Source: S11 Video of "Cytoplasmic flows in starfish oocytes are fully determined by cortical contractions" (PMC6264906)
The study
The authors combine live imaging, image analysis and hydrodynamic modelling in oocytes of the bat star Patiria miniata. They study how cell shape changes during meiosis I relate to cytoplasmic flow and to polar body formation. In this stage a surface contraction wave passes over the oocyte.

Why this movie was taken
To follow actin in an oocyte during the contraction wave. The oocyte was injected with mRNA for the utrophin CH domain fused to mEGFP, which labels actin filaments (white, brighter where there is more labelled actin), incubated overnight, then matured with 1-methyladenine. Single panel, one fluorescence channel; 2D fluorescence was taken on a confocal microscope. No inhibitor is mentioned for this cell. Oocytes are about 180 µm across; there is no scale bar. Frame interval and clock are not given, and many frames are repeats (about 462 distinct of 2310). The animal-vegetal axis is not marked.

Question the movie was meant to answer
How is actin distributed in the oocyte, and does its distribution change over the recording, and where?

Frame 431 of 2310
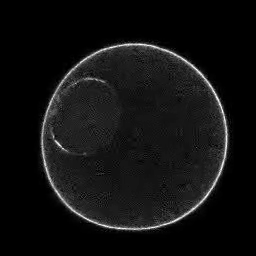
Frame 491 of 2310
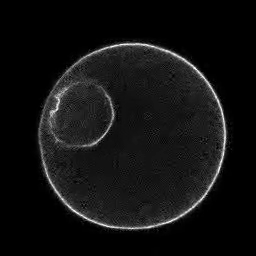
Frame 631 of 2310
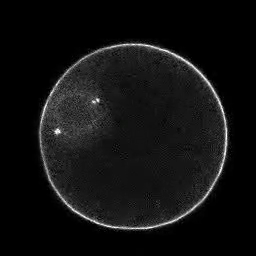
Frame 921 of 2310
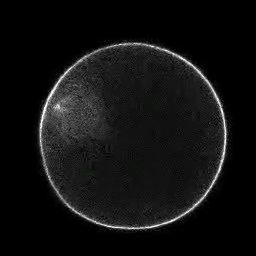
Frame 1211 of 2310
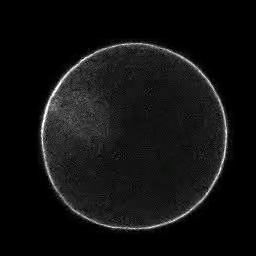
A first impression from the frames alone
Cortex beside the nucleus loses actin around envelope opening, then a bright cap grows inside a widening dim zone. Frames: cortical actin next to the nucleus weakens before shell arcs are visible (396-431) and is clearly thin and slightly bowed out at 462-491. Recovery starts directly over the nucleus and grows into a bright cap, while both flanks stay dim and the dim zone widens. Inference: a centre-bright, surround-dim pattern spreading from the nucleus resembles a cortical response to material leaking from it, such as Cdk1-cyclin B or a Ran-related factor. The shell could also compete for monomer, but it is gone long before the flanks recover. The notes describe the pattern without a cause.

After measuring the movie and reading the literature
Egg-cell actin rim fades outward from the nucleus
In the one maturing starfish egg cell that could be examined at this stage, the actin rim over the nucleus fades by over a third as the nuclear envelope opens, then refills from the centre into a bright cap while the fading moves outward to about the cell's equator.

Limits first: this is one oocyte (1 of 1), one plane. The tests that would establish cause cannot be run on it, and the only other actin movie (S12) begins after this stage and shows little of the later cap-and-ring pattern.

The pattern itself is real. The actin cortex is nearly even until the nucleus starts to open. The cortex over the nucleus then falls to about 0.6 of its earlier level by frame 481, while cortex more than 90° away stays near 0.97; a window rotated round the cell finds the loss only there.

Nucleoplasmic probe signal begins to rise at 373, cortical loss is significant at 409, and the actin shell appears at about 425-433. The lead over the shell is short, 3-5 distinct images, and most of the loss happens while the shell is bright. Cytoplasm around the nucleus also dims by about 10%. So the shell cannot start the loss, on visible evidence, but probably adds to it.

Next, the centre refills, passes its old level by about 701 and becomes a cap of at least 1.2. Dimming meanwhile reaches 40°, 60°, 70° and 80° in order on both flanks (rank correlation 0.98), after the shell has gone. It slows near 80-90°; beyond that it merges with fading of the whole cortex, and on one flank the minimum stalls. Actin swept into the cap explains little: the gain is at most 13% of the loss, with saturation as a caveat. Nucleus, dim zone, cap and future polar body share an axis, so nucleus and animal pole cannot be told apart. The 'bowed out' detail is not supported.

The leading explanation is a nuclear factor that leaks and acts on the nearest cortex. Cdk1-cyclin B fits: in this species it leaves the nucleus, forms a slow gradient and inhibits RhoA; a relaxation wave at M-phase entry is also mentioned. RGA-3/4 is another candidate. None explains why the centre recovers first. All of this is inference.

The source paper uses the movie for actin at the polar body; Fig 8F is one late frame. Softening and actin change around breakdown are known. What is left as new is the spatial sequence: loss over the nucleus, ordered spread to about 80°, centre-first recovery. Two key older papers were not readable, so novelty is modest. Displacing the nucleus with a membrane marker and Arp2/3 inhibition would decide.

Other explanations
1. Competition for monomer or UtrCH by the F-actin shell (0.2 as main cause; a contribution is likely). For: most of the drop is at 421-481 with the shell bright; perinuclear cytoplasm falls 22.3 to 19.9 while far cytoplasm rises to 22.8. Against: loss is significant at 409; 60-80° dims at 669-881, when the shell is gone. The nuclear actin cloud persists then, so slower competition is not excluded.
2. Animal-pole prepattern responding to global M-phase entry (0.2). For: all centres coincide at 202-206°; the front slows near 80-90°. Against: ordered outward spread. Untested here.
3. Cortical flow carrying actin inward to the cap (0.05). Axisymmetric sum relative to the far pole: cap gain is 1-13% of the loss at 601-1101, and the centre loses first. Cap saturation makes the gain a lower bound.
4. Artefact: focus, tilt, bleaching, saturation (0.05). Against: edge-following band, before-after ratio at the same angle, both flanks agree. For: slow global loss (0.65 at 2251) affects late values; without a membrane marker, microvillar loss cannot be told from cortical actin loss.

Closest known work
Nearest, PMC5636809 (passages opened): same species; nuclear Cdk1-cyclin B release, animal-vegetal gradient, Cdk1 inhibition of RhoA, nucleus displacement redirecting the exit wave, mention of an entry relaxation wave SCWa. LEFT AS NEW: the sequence of F-actin loss over the nucleus at envelope opening, its ordered spread to about 80°, and centre-first recovery to a cap.
PMC9206115 (passages opened): Rho GAP RGA-3/4 stored in the starfish GV, released at GVBD, then cortical; another candidate factor.
PMC7158055 (review, passages opened): actin spikes lost, microvilli shorten and stiffness falls at GVBD; F-actin pools change (cites Heil-Chapdelaine & Otto 1996 and Hamaguchi 2007, neither opened). No such spatial sequence in the passages read.
PMC3832532 (passages opened): local actin and tension fall at the animal pole at polar body bulging, much later.
PMC7028370 (keyword search only, no match for 'cortex' or 'cortical'): the shell.
PMC6080919 (passages opened): Ran/Arp2/3 actin on chromosomes; cites the mouse actin cap.
PMC7705106 (passages opened): ArpC1 weak at the cortex until extrusion, which does not favour Arp2/3 as early cap builder.
PMC5788506 (passages opened): nuclear actin network anchored to the cortex and disassembling.
PMC2706993 (passages opened): early hormone-driven cortical actin changes, no such sequence in passages read.

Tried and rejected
'Bowed out at 462-491': not in the radius. First kymograph: edge finder jumped onto the shell near 480; replaced. GV disc misplaced in a check's shell/nucleoplasm series; nucleoplasm remeasured with the fitted centre. Shell-rim percentile in a check was contaminated by cortex (base SD 34, no onset), so shell timing rests on checks. Perinuclear/far ratio shows no early rise (onset 893): no direct sign of probe leaking out before the shell. Spread past the equator: not separable from the global fade. Inward flow: mass balance fails. Diffusive v linear: undecided. Repeat in S12: wrong stage. Clock: about 11 s per distinct image if matched to the published 40-55 min from NEBD to the wave; inference only.

